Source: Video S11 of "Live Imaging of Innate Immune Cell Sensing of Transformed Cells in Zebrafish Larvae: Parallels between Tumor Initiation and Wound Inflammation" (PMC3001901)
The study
The authors express an oncogenic form of human HRAS (V12RAS) in cells of the skin of living zebrafish larvae, film the innate immune cells around them, and compare their behaviour with that at skin wounds.

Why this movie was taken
It is part of the tests of whether hydrogen peroxide (H2O2) is involved. The larva, about 4 days old, was loaded before imaging with acetyl-pentafluorobenzene sulphonyl fluorescein, a dye that becomes green fluorescent when exposed to H2O2. The V12RAS cells, mucus-secreting cells of the epidermis, are also green, because V12RAS is fused to eGFP and lies at the membrane; dye and eGFP therefore share a colour. Red is LysC:DsRed, which marks leukocytes, largely neutrophils. Confocal microscopy, single panel, unwounded flank skin. Any arrow is drawn by the authors. One frame per minute; the printed clock runs from 0 to 117 min. Scale bar 48 µm.

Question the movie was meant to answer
Does the H2O2 dye signal change around V12RAS cells over time, where and when, and what do the red leukocytes do over the same period?

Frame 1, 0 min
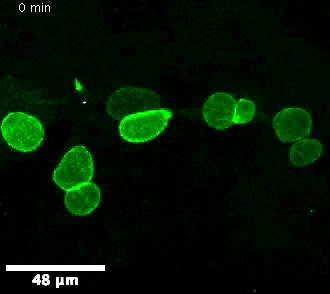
The larval flank skin is a thin epidermis with mucus-secreting cells scattered among ordinary keratinocytes, and leukocytes, largely neutrophils, can crawl through and beneath it. In wounded zebrafish fins, epithelial cells make H2O2 through the oxidase Duox, and this helps to draw leukocytes in within minutes. Here there is no wound, so the experiment asks whether cells carrying active RAS, or the healthy cells around them, generate the same signal. The dye becomes fluorescent when H2O2 removes its sulphonyl group. That step is essentially irreversible, so the signal records accumulated exposure more than the momentary H2O2 level.

At the start, nine or so V12RAS cells, about 10–25 µm across, lie singly or in touching pairs. Their bright rims fit V12RAS-eGFP at the membrane, and the contacts within some pairs are brighter, probably because two membranes lie together. The cells differ in brightness, which may reflect expression level or depth; dye inside them cannot be separated from eGFP. The surrounding skin is therefore the more informative place, and it is nearly dark apart from a faint haze near the leftmost cells, so little dye has been converted there. No LysC:DsRed leukocyte is in view, giving a baseline without visible recruitment.

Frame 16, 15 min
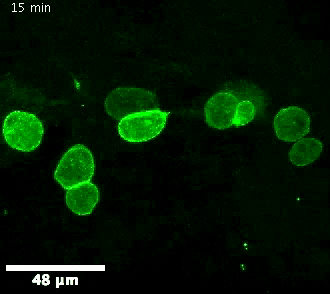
The skin beside one V12RAS pair, a large round cell touching a small one, may be accumulating H2O2. A diffuse dye-like haze appears there at 10 min and peaks at 13–15 min at about three times its starting brightness; the authors' arrow marks this site at 11 min. It reaches some 7–10 µm beyond the small cell and lacks the sharp rim of V12RAS-eGFP, which fits converted dye in neighbouring tissue. It lies mainly on one side, so H2O2 may be made or retained in particular adjacent cells. The frames cannot tell whether the V12RAS cells or nearby keratinocytes make it. The rise is not purely local: from 10 min skin across the field brightens faintly, and the dim partner of the brightest V12RAS cell gains about half its brightness by 11–12 min before falling back. A general dye or focus change therefore contributes. It is too small to be the haze itself, but a focus shift could have brought an out-of-focus eGFP cell into view.

The brightest V12RAS cell already extends a short, changing process from one corner, so such protrusions need no leukocyte contact. No LysC:DsRed leukocyte is visible yet, so the haze appears before any visible recruitment and without a labelled leukocyte in view as its source.

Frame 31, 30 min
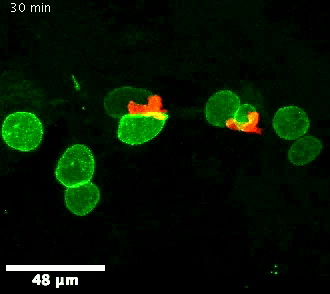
LysC:DsRed leukocytes have now reached the V12RAS cells and are probing them, probably guided by a local attractant. The first enters between the two cells of the rightmost pair at 16 min and stretches toward the haze pair by 18 min. A leukocyte, probably the same one, lies on the haze pair from 19 min, while another is at the rightmost pair by 20 min. At 22 min leukocyte material wraps the small haze-pair cell, probably two leukocytes together. One then touches the brightest cell by 24 min, having moved at roughly 16 µm/min, plausible for a neutrophil. At 30 min one leukocyte lies along the border of each of these two pairs. The V12RAS cells keep their outlines, so contact has not visibly led to engulfment. The small haze-pair cell, still until about 18 min, starts to swing around its partner by 27 min, so leukocytes may be pushing it or loosening its attachment.

The haze preceded the first leukocyte by about 6 min and contact with the haze pair by about 9 min. This is consistent with H2O2 acting as an attractant but not proof, since the first pair contacted had no haze. By 25–30 min the haze has lost most of its rise, and the faint brightening of the wider skin has faded with it. Accumulated dye should not fade unless it leaks, bleaches or leaves focus, so the two readings of the haze remain open.

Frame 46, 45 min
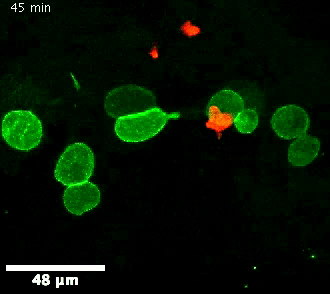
The leukocytes keep patrolling, trading V12RAS targets after brief contacts. Between 30 and 32 min the leukocyte on the brightest pair stretches off the brightest cell's corner and probably becomes the one across the haze pair's contact, while that pair's earlier visitor probably moves to the rightmost pair; each transfer covers about 27 µm in a minute. By 34–35 min both labelled leukocytes in view are in open skin. One then turns back at roughly 12 µm/min, touches the small haze-pair cell by 39 min and moves onto its larger partner by 43–45 min. Such a return suggests a local or surface cue, though random search could also produce it.

The brightest V12RAS cell's corner process, rounded off at 16–22 min, is out again and becomes about 7 µm long by 45 min, with no leukocyte attached. A departing leukocyte may have drawn it, but the same corner protruded before any leukocyte arrived, which favours the V12RAS cell's own protrusive activity. No V12RAS cell is lost, and the small haze-pair cell has swung further around its partner, to about 30°.

The haze persists faintly and is a little clearer at 42–45 min. The rest of the skin brightens slightly at the same time, so a field-wide dye or imaging change fits better than new local H2O2, and no broad dye rise accompanies the visits.

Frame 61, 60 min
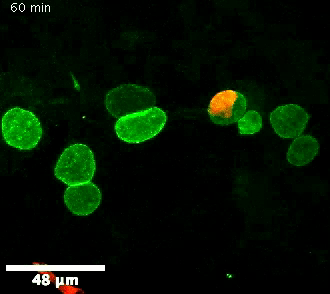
The leukocytes keep cycling through search, contact and release, with no labelled cell staying throughout. One crawls past the brightest pair at 48 min, spreads over the lower cell of the lower-left pair at 53 min, moves to that pair's upper cell near the junction by 54–55 min, then leaves. Another, or several in turn, repeatedly visits the rightmost pair. At least three are in view at 58 min, one stretched across the haze pair. By 60 min a leukocyte is spread over about half of that pair's larger cell, its edge following the cell's contour. This closer adhesion may be early phagocytosis, but it could equally lie above or below the cell, whose outline persists. The empty skin at 47 min is not a lull: that frame repeats the 0 min image.

The brightest cell's process thins by 52 min and is gone by 54 min, fitting a transient protrusion or a retracting tether. The small haze-pair cell grows a short point by 57 min, with no leukocyte seen on it since 46 min, which favours protrusion of its own. Its contact with its larger partner is narrowing.

The haze stays faint and no clear dye signal appears around the visited cells. A very faint diffuse patch does begin to show near 60 min in open skin, roughly 25 µm from the haze pair, where no V12RAS outline is visible.

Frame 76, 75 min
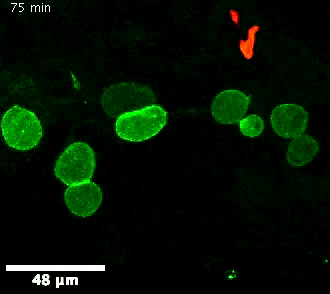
The leukocytes release the V12RAS cells intact and return within minutes, so the broad adhesion at 60 min was probably inspection, which weakens my early-phagocytosis reading. By 62 min that leukocyte has slid off the larger haze-pair cell toward its small partner. At 68 min a leukocyte cups the small cell while reaching toward the rightmost pair, and by 70 min one, probably the same, lies along that pair's junction. Another enters at 65 min, crosses open skin at about 7–22 µm/min, reaches the larger haze-pair cell at about 20 µm/min, spreads on it at 72 min and has left it by 74 min. The fast approach suggests a local cue but does not identify it.

That larger cell carries a tiny point at 74–75 min where the leukocyte left it, modest support for a membrane tether. The haze pair's two cells, long in broad contact, now barely touch.

The original haze is barely detectable. A second dye-like patch, about 12 by 30 µm, lies in open skin some 25 µm from the haze pair, clearest at 64–70 min and fading by 75 min. It is about a quarter as strong as the early haze and contains no V12RAS outline, so it could be converted dye in ordinary skin or out-of-focus tissue. The newcomer passes by or through it at 69–71 min; one passage cannot show attraction, and the visited cells gain no new haze.

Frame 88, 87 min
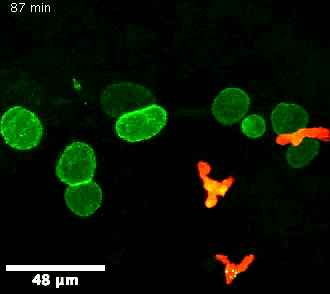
The leukocytes briefly abandon the V12RAS cells and then return, so surveillance here comes in bouts. None is in view at 77–79 min, but from 80 min one spans the rightmost pair's junction. It, or a successor, overlaps the small haze-pair cell at 82 min and stays between the two pairs until 86 min. At 87 min a leukocyte again lies along the rightmost junction, probably squeezing partly between the two cells, which remain intact. Another leukocyte enters by 80 min, turns and crawls about 10 µm/min toward these pairs, then extends three lobes in open skin, perhaps sampling competing cues.

No new dye signal precedes this return, so any H2O2 guiding it is below detection or another cue acts. This second leukocyte is yellower than the others even in open skin, with about twice their signal in the dye channel. It could carry dye converted by its own oxidase, but DsRed is at the display ceiling in all of them, so bleed-through from an unusually bright cell could look the same. The bright puncta beneath the lowest leukocyte were already there, so they do not show uptake.

The point on the larger haze-pair cell is gone, fitting a short-lived tether or protrusion. A narrow gap now separates that cell from its small partner.

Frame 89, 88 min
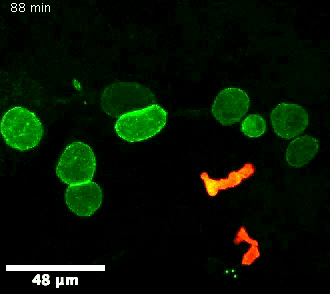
The leukocytes are switching from sampling to directed crawling. Within one minute, the three-lobed cell commits to one of its lobes: the one facing the haze pair and the rightmost pair advances about 11 µm while the other two shorten, leaving a body some 25 µm long. This fits competition between protrusions, in which one wins and sets the front, as known from neutrophils elsewhere. The lower leukocyte likewise moves about 13 µm toward these pairs, leaving the bright puncta behind in the skin, so they were not its cargo.

The leukocyte on the rightmost junction is gone, probably past the field edge it already touched, or out of focus. Both V12RAS cells remain intact and have barely shifted, so it may have crossed over or under their rims rather than squeezing between them as I suggested.

No new dye signal accompanies this turn. The yellower tint is strongest in the thickest part of the middle leukocyte, favouring bright overlapping signal over local H2O2.

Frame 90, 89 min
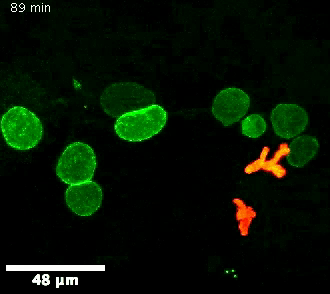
The middle leukocyte completes its directed run and reaches the rightmost pair. Its body moves about 20 µm in this minute, faster than its earlier 10–11 µm/min, so its rear now sits where its front was. On arrival it branches again: one arm touches the near edge of the lower V12RAS cell, another points toward the small haze-pair cell, and a third passes below. The single winning front was therefore brief; renewed branching probably reflects probing at close range, where cues come from several sides. The lower leukocyte follows at about 14 µm/min, fitting a shared cue or a signal from the first leukocyte.

The larger haze-pair cell again has a small bump facing the leukocytes, though none was touching it a minute ago. If real, this favours its own protrusion over a tether.

No new dye signal accompanies the approach. The yellower tint now fills even the thin arms, so thickness alone no longer explains it; DsRed brightness or converted dye remains possible.

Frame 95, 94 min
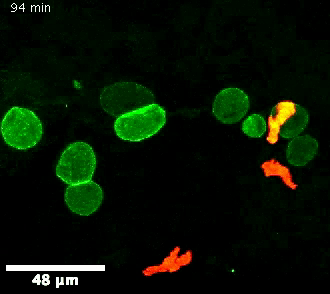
The leukocytes meet, pass each other and return to the V12RAS cells, while a third joins them. The yellower cell retracts its arms into a compact body by 90 min, and the following, redder one stretches a thin tip almost to it at 91 min. They overlap at 92 min and, judged by tint, swap sides. The yellower cell then elongates between the haze pair and the rightmost pair and moves about 20 µm in the last minute to spread over part of that pair's upper cell. The redder one stays beside the lower cell. This fits brief leukocyte-leukocyte contact, perhaps with signalling, or simply crossing at different depths.

The newcomer enters from below at 92 min and crawls about 14 µm/min toward this group, two lobes leading. Neutrophils elsewhere relay attractants such as LTB4, but a shared skin cue would suffice.

The yellow tint largely travels with one cell rather than appearing in both at the same site, favouring a cell-specific cause over local H2O2. No new dye signal appears in the skin, and the visited cells remain intact. The larger haze-pair cell's bump has gone again.

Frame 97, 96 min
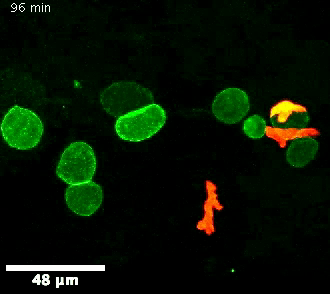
The leukocytes are inspecting one V12RAS pair together, each fitting itself to a different surface. The yellower cell compacts on the rightmost pair's upper cell at 95 min, then spreads as a cap about 18 µm wide along that cell's outer margin. The redder one stretches to nearly 30 µm with a broad front reaching the same cell, then turns to lie across the pair's junction by 96 min, one end at the small haze-pair cell. Such contour-following suggests adhesion or confinement between skin layers. It could precede phagocytosis, but both V12RAS cells remain visible.

The newcomer covers about 20 µm, then 15 µm, turning from the rightmost pair more toward the haze pair. Its forked front becomes one leading tip with a side branch, fitting steering by protrusion choice.

No new dye haze appears. The two leukocytes keep different tints even on the same V12RAS cell, further favouring a cell-specific cause over local H2O2 or simple eGFP overlap.

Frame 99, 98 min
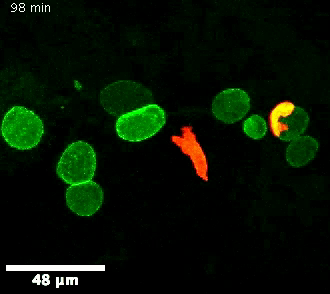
The leukocytes break up their joint inspection. The redder one vanishes from the rightmost junction within a minute. It may have left sideways: its far end was already near the field edge, leaving fully would need about 30 µm in that minute, close to the fastest transfers seen earlier, and other leukocytes have come and gone by this same junction. A change of depth between skin layers could also hide it. The two V12RAS cells again meet where it lay, intact.

The yellower leukocyte stays but slides around the upper cell's margin, from cap to crescent, with a small inward hook by 98 min. This resembles crawling along an adhesive surface more than a closing phagocytic cup, although the hook could be an early attempt at one. The hook is redder than the body despite overlying the V12RAS cell, further evidence against simple eGFP overlap.

The newcomer advances about 15, then 12 µm, but veers toward the brightest V12RAS cell, its forked front within roughly 7 µm. My reading that it was steering toward the haze pair was premature. No new dye haze marks either target, so this choice has no visible H2O2 correlate.

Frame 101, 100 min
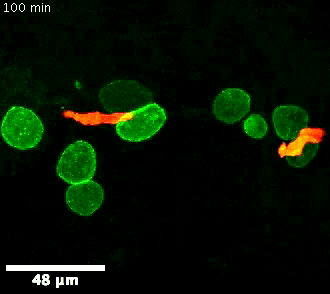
The leukocytes are making very brief inspections of V12RAS cells. The newcomer covers about 28 µm by 99 min and spreads over most of the brightest cell. By 100 min its body has moved another 23 µm or so, stretching into a thin, roughly 34 µm cell directed toward the leftmost V12RAS cell, with its rear still at the bright pair's junction. The rapid release, with the target intact, favours surveillance over engulfment.

The other leukocyte's hook is gone by 99 min, weakening the phagocytic reading. It slides down to the lower cell, narrowing where the two V12RAS cells meet, then lies across their junction, probably as one cell.

The newcomer yellows over the brightest cell, then reddens except where they overlap. For this cell, eGFP overlap explains the tint better than rapid, irreversible dye conversion. The yellower leukocyte differs, because it carried its tint through open skin before reaching a V12RAS cell. No new dye haze accompanies these visits.

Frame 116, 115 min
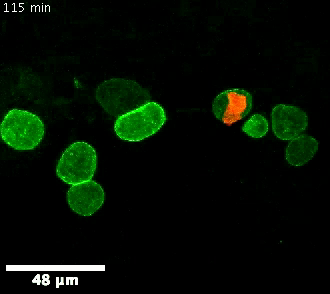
The leukocytes continue surveillance, but one now probably makes a longer inspection instead of a passing contact. The newcomer probably completes its run to the leftmost V12RAS cell, moving about 32 µm to touch it by 101 min; a leukocyte is at its outer side, at the field edge, at 102 min and gone by 103 min. After two minutes with none in view, a leukocyte re-enters at the rightmost junction at 105 min, then probably crawls, averaging about 10 µm/min, over the small haze-pair cell to the far margin of the larger one by 109 min. It changes shape there through 115 min, its roughly 16 µm body by then almost entirely within the target's outline. This fits crawling over or under an intact cell; early phagocytosis remains possible.

The small cell has a point from 110 to 115 min on the side where the leukocyte's front lay at 107–108 min, fitting a membrane tether or contact-triggered protrusion. In another movie of this study, a departing neutrophil draws a thin thread from a V12RAS cell.

This leukocyte looks yellower mainly where it overlaps V12RAS cells, so eGFP overlap explains its tint; that does not explain the earlier leukocyte that was yellow in open skin. No new dye haze accompanies these visits, so sustained contact needs no detectable H2O2 rise.

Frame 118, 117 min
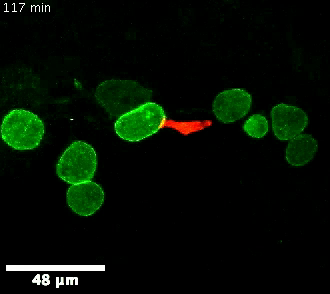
The leukocyte ends its long inspection and crawls straight to another V12RAS cell, so prolonged contact was again not capture. At 116 min its front is in open skin while its rear still overlaps the larger haze-pair cell. By 117 min it has let go, advanced its front about 20 µm and touched the brightest cell. The abandoned cell keeps its full outline, weakening my phagocytosis reading. At 116 min the leukocyte is more orange only inside that outline and loses the tint in open skin, so eGFP overlap is the main cause in this cell.

The brightest cell shows a small point at 116 min, close to where the leukocyte touches a minute later. If real, it favours the V12RAS cell's own protrusion over a tether. The small haze-pair cell's point retracts by 117 min.

No new dye haze precedes this run. Across the movie, visits recur without a sustained, detectable H2O2 rise; the early haze remains ambiguous, and low or brief H2O2, or another attractant, could guide them.

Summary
V12RAS-eGFP cells persist singly or in pairs in unwounded skin, while LysC:DsRed leukocytes, probably mostly neutrophils, repeatedly inspect them. At 0 min no leukocyte is in view and the surrounding skin is nearly dark. A haze appears beside one pair at 10 min and peaks at 13–15 min. The first leukocyte touches the neighbouring, rightmost pair at 16 min, and the haze pair is contacted from 19 min. Leukocytes then alternate between crawling, contact and release, usually at about 7–20 µm/min and occasionally near 30. Their shapes follow the target: spread over half a cell at 60 min, a crescent along its margin at 98 min. No leukocyte is in view at 77–79 or 103–104 min, but visits resume each time, so surveillance comes in bouts. One leukocyte stays on a cell from about 109 to 116 min, then contacts the brightest cell at 117 min. Every V12RAS cell remains, so I saw inspection without completed engulfment. Repeated returns suggest a local cue or adhesion, though random search could contribute.

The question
The movie answers partly. The leukocyte behaviour is clear: absent at 0–15 min, present from 16 min, then visiting repeatedly to 117 min. A dye-channel rise does occur, about threefold, on one side of the haze pair, where the authors place an arrow at 11 min. It comes about 6 min before the first leukocyte and 9 min before contact with that pair, and most of it is gone by 25–30 min. It fits a brief H2O2 rise before recruitment, but the whole field brightens faintly at the same time, and the later small fluctuations also follow the field. Dye loss, bleaching, or an out-of-focus cell brought in by a focus change are therefore not excluded. A much weaker patch in open skin at about 60–73 min contains no V12RAS cell. No strong or sustained rise accompanies later visits. Weak or brief H2O2, or signal inside V12RAS cells, would be hidden. One leukocyte carries extra dye-channel signal in open skin from about 81 min; dye converted by its own oxidase or DsRed bleed-through could explain it. This movie has no inhibitor or control, so causation cannot be judged from it. Other cues are plausible: in other work on RAS-transformed zebrafish epidermis, neutrophil recruitment needed the chemokine receptor Cxcr2, while a short oxidase-inhibitor treatment did not reduce it [PMC4221567].

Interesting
1. The haze pair separates. It is steady to about 18 min, swings around its contact during the first visits (about 5° to 30° by 36 min), then draws apart, with centres about 12 µm apart at first and 15 µm by 87 min, when a narrow gap is visible; other pairs stay joined. Leukocytes may loosen adhesion, or RAS or skin movement may do so. The separation is fairly certain, its cause is not. Compare pairs with and without leukocytes, using a junction reporter and depth stacks.

2. V12RAS cells form short-lived points. The brightest cell's corner process is present at 0–14 min, before any leukocyte, and the small haze-pair cell grows one at 57 min with no leukocyte seen on it for about ten minutes, so some are the cells' own protrusions. Others follow a leukocyte's departure (74–75 and 110–115 min) and could be membrane tethers. Fast imaging with an actin reporter, with and without leukocytes, would separate these.

3. Visits are uneven: each cell of the haze and rightmost pairs is contacted in about 20–40 of the frames, every other cell in fewer than 10, and the bright leftmost cell in only two. Membrane eGFP brightness therefore does not predict visits here. Leukocytes often enter beside the rightmost pair, so entry routes may matter as much as local cues. Confidence is low with one field. Track many larvae, using eGFP-only controls and a spectrally separate H2O2 sensor.

